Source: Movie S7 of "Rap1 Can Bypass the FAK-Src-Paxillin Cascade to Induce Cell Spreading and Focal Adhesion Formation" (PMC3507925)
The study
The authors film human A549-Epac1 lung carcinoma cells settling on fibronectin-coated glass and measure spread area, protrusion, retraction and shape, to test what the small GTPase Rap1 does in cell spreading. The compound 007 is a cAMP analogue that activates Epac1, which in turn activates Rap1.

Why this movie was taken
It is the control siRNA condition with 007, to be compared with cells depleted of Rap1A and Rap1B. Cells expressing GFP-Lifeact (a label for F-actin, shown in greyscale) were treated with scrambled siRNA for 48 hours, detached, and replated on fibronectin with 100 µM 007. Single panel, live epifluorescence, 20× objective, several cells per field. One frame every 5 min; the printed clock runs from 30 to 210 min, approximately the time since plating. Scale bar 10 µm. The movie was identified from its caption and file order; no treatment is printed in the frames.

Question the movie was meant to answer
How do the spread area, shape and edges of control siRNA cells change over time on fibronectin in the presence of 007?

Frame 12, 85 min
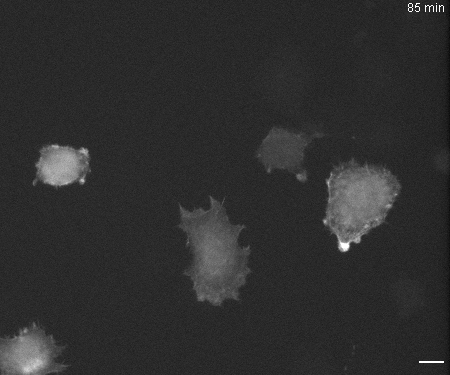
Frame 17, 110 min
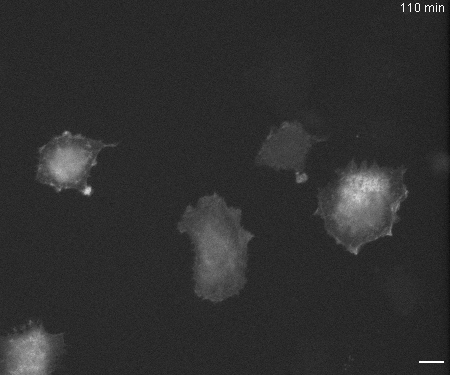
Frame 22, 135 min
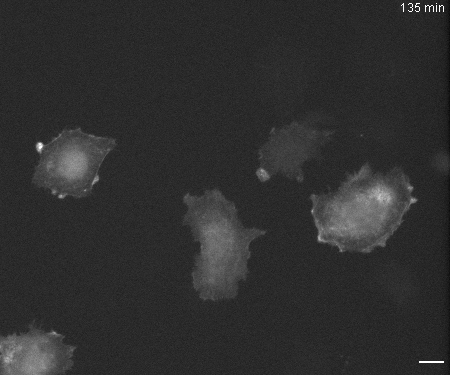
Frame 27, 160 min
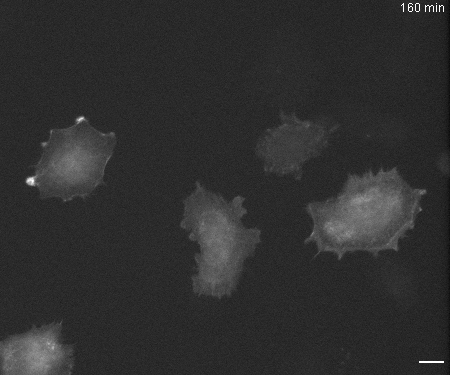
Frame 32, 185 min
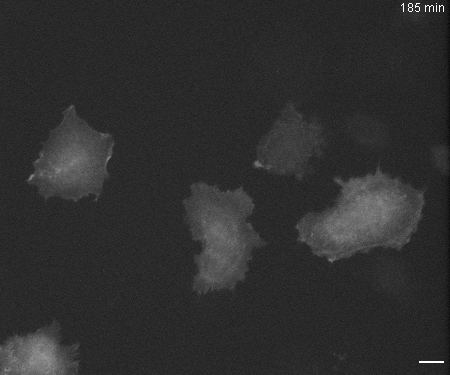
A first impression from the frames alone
Repeated F-actin bursts at one site appear to become stable corners, while most one-frame bursts leave nothing. In the leftmost cell, an intense knob at the upper-right corner at 90-100 min is replaced by a thin process lasting to about 120 min. Flares at its top corner at 145-160 and again at 175-180 min leave a tapered point by 185 min. In the faint cell, a stalked knob at 110-115 min is followed by the margin tapering to that site at 120 min. Bursts seen in only one frame, such as the leftmost cell's left side at 125 min, vanish without a clear extension. This suggests, as inference, that the lifetime or recurrence of a burst decides whether the edge becomes anchored. Exceptions exist: the lower-corner cell's one-frame ruffle at 195 min is followed by a spiky sheet, so this is a tendency from few events. The background asks about edges but does not describe this switch, and Rap1 could plausibly act on it through integrin adhesion.

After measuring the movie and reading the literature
Brief actin flares often leave lasting edge
Bright actin flares do appear at the edges of these spreading cells, but flares seen in a single frame were followed by new edge still present 10-15 minutes later in 24 of 31 cases, against 9 of 14 for longer ones, so the proposed rule that a longer or repeated flare is what anchors the edge is not supported.

What cannot be tested here comes first. No adhesion marker was filmed, flare lifetime is unresolved at 5 min per frame, scoring was not blind, and each condition has one field. Anchoring, its cause and any role for Rap1 are therefore untested.

A spreading cell keeps pushing out its edge, and some pushes stick. The first reader proposed that bright F-actin flares stick when they last or recur and leave nothing when seen once.

The flares are real. In the leftmost cell the upper-right and top flares are followed by lasting edge, as described. But in the same cell three one-frame flares (lower right 110 min, lower left and upper left 140 min) also leave edge for over an hour. The faint cell's 110-120 min knob, cited as anchoring, loses its site by 140 min for good.

I scored 45 strong flares in three cells. The site was still covered 10 and 15 min later for 24 of 31 one-frame and 9 of 14 multi-frame flares (p=0.47). By cell, multi against one-frame, it was 0/5 v 3/6, 4/4 v 18/22 and 5/5 v 3/3; stratified, the difference is -0.09 (interval -0.25 to 0.06). Repeated or long flares held less than single ones within cells (p=0.039, uncorrected), opposite to the proposal. Six detection settings show no holding difference for lifetime. Bright and dim new area survive alike, 57% v 58%. In the Rap1-depleted movie with 007, 9 of 18 and 2 of 4 sites held; the control without 007 held 6 of 6.

Some measurements go the other way. Multi-frame flares are more often followed by a sharp corner (6/20 v 4/53 over three movies, stratified p=0.026, uncorrected) and advance slightly further (6.4 v 3.3 px in this movie, p=0.098). The six corner cases come from two cells in which no multi-frame site was held (0/7), so they are not stable corners. With 14 multi-frame events a modest effect remains possible.

Best reading, an inference at about 75%: ordinary protrusion turnover, with outcome varying by cell, and striking examples selected by eye. Flares may slightly prefer convex edges (p=0.07 here, p=0.001 in the Rap1-depleted movie, absent in the third).

The source paper measures whole-cell gain, loss and shape and never scores flares in the parts read. The nearest paper opened shows, with adhesions imaged, that contact time and cycles decide maturation. Nothing new is established here.

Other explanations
1. Lifetime or recurrence decides anchoring (first reader). For: the two leftmost sites; corner excess 6/20 v 4/53; slightly larger advance. Against: 24/31 one-frame sites hold; the repeated/long difference is negative within cells; the faint-cell example retracts; corner cases are unheld. About 8%.
2. Reverse order: existing corners host repeated flares. For: a point beside the leftmost top site before its first flare; pre-flare edge slightly more convex than distance-matched sites in S7 (0.471 v 0.490, n=54, p=0.07) and S8 (0.544 v 0.578, n=78, p=0.001, events pooled over 3 cells). Against: small, absent in S5 (n=36, p=0.28). About 25% as a contributor; it can coexist with the best explanation.
3. Persistent knobs as tips of narrow, retracting processes. For: all 6 multi-frame corner cases come from two cells with 0/7 sites held; the stalked faint-cell knob. Against: leftmost 4/4 and brightest 5/5 multi-frame sites hold. About 15%, for those two cells only.
4. Artefact (noise, saturation, focus, threshold). Flares are far above noise and only later frames were scored. Saturation may inflate the mask in the flare frame; the faint cell is closest to threshold, so its corner and holding scores are the least secure. Under 5% for the flares; about 10% for the faint-cell scores.

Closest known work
Nearest opened: PMC4167701 (passages). Filopodia β3-integrin adhesions mature only where the nearby lamellipodium cycles and pauses; contact time and number of retraction cycles decide. Same: a duration/repetition rule for edge anchoring. Differs: adhesions imaged directly in fibroblasts, cycles of about 38 s out and 28 s back, invisible at 5 min. Left as new here: nothing established.
PMC3237434 (passages opened): cells on square islands extend lamellipodia from corners with focal adhesions. Same: corners host protrusion (rival 2). Differs: imposed shape, PDGF.
PMC3507925 (source, opened): protrusion persistence under 007, no single-event fate.
Abstracts in search only, not opened: PMC2535565 (nascent adhesions slow actin flow) and PMC2684528 (protrusions need nascent adhesions to persist).

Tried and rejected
1. Pre-flare edge compared with all edge pixels gave a strong 'corner precedes flare' effect (p<0.001 in two cells); nearest-edge projection favours convex sites, and with distance-matched points it shrinks to p=0.07 in S7.
2. 'Flare sites hold more than quiet sites' (77% v 24%) rejected as evidence of anchoring; the bright v dim test of new area is null.
3. The pooled lower holding of multi-frame flares (9/14) is not evidence that they hold less: it comes from one cell. The repeated/long deficit (p=0.039) is uncorrected and also mainly the faint cell (0/6 v 3/5).
4. S5 advance estimate (+15 px) rests on 2 multi-frame flares and is ignored.
Not done: blind manual scoring, S1 and S9-S12, conversion rates between conditions. The lower-corner cell was excluded (touches the border), so the first reader's own exception at 195 min was not scored.

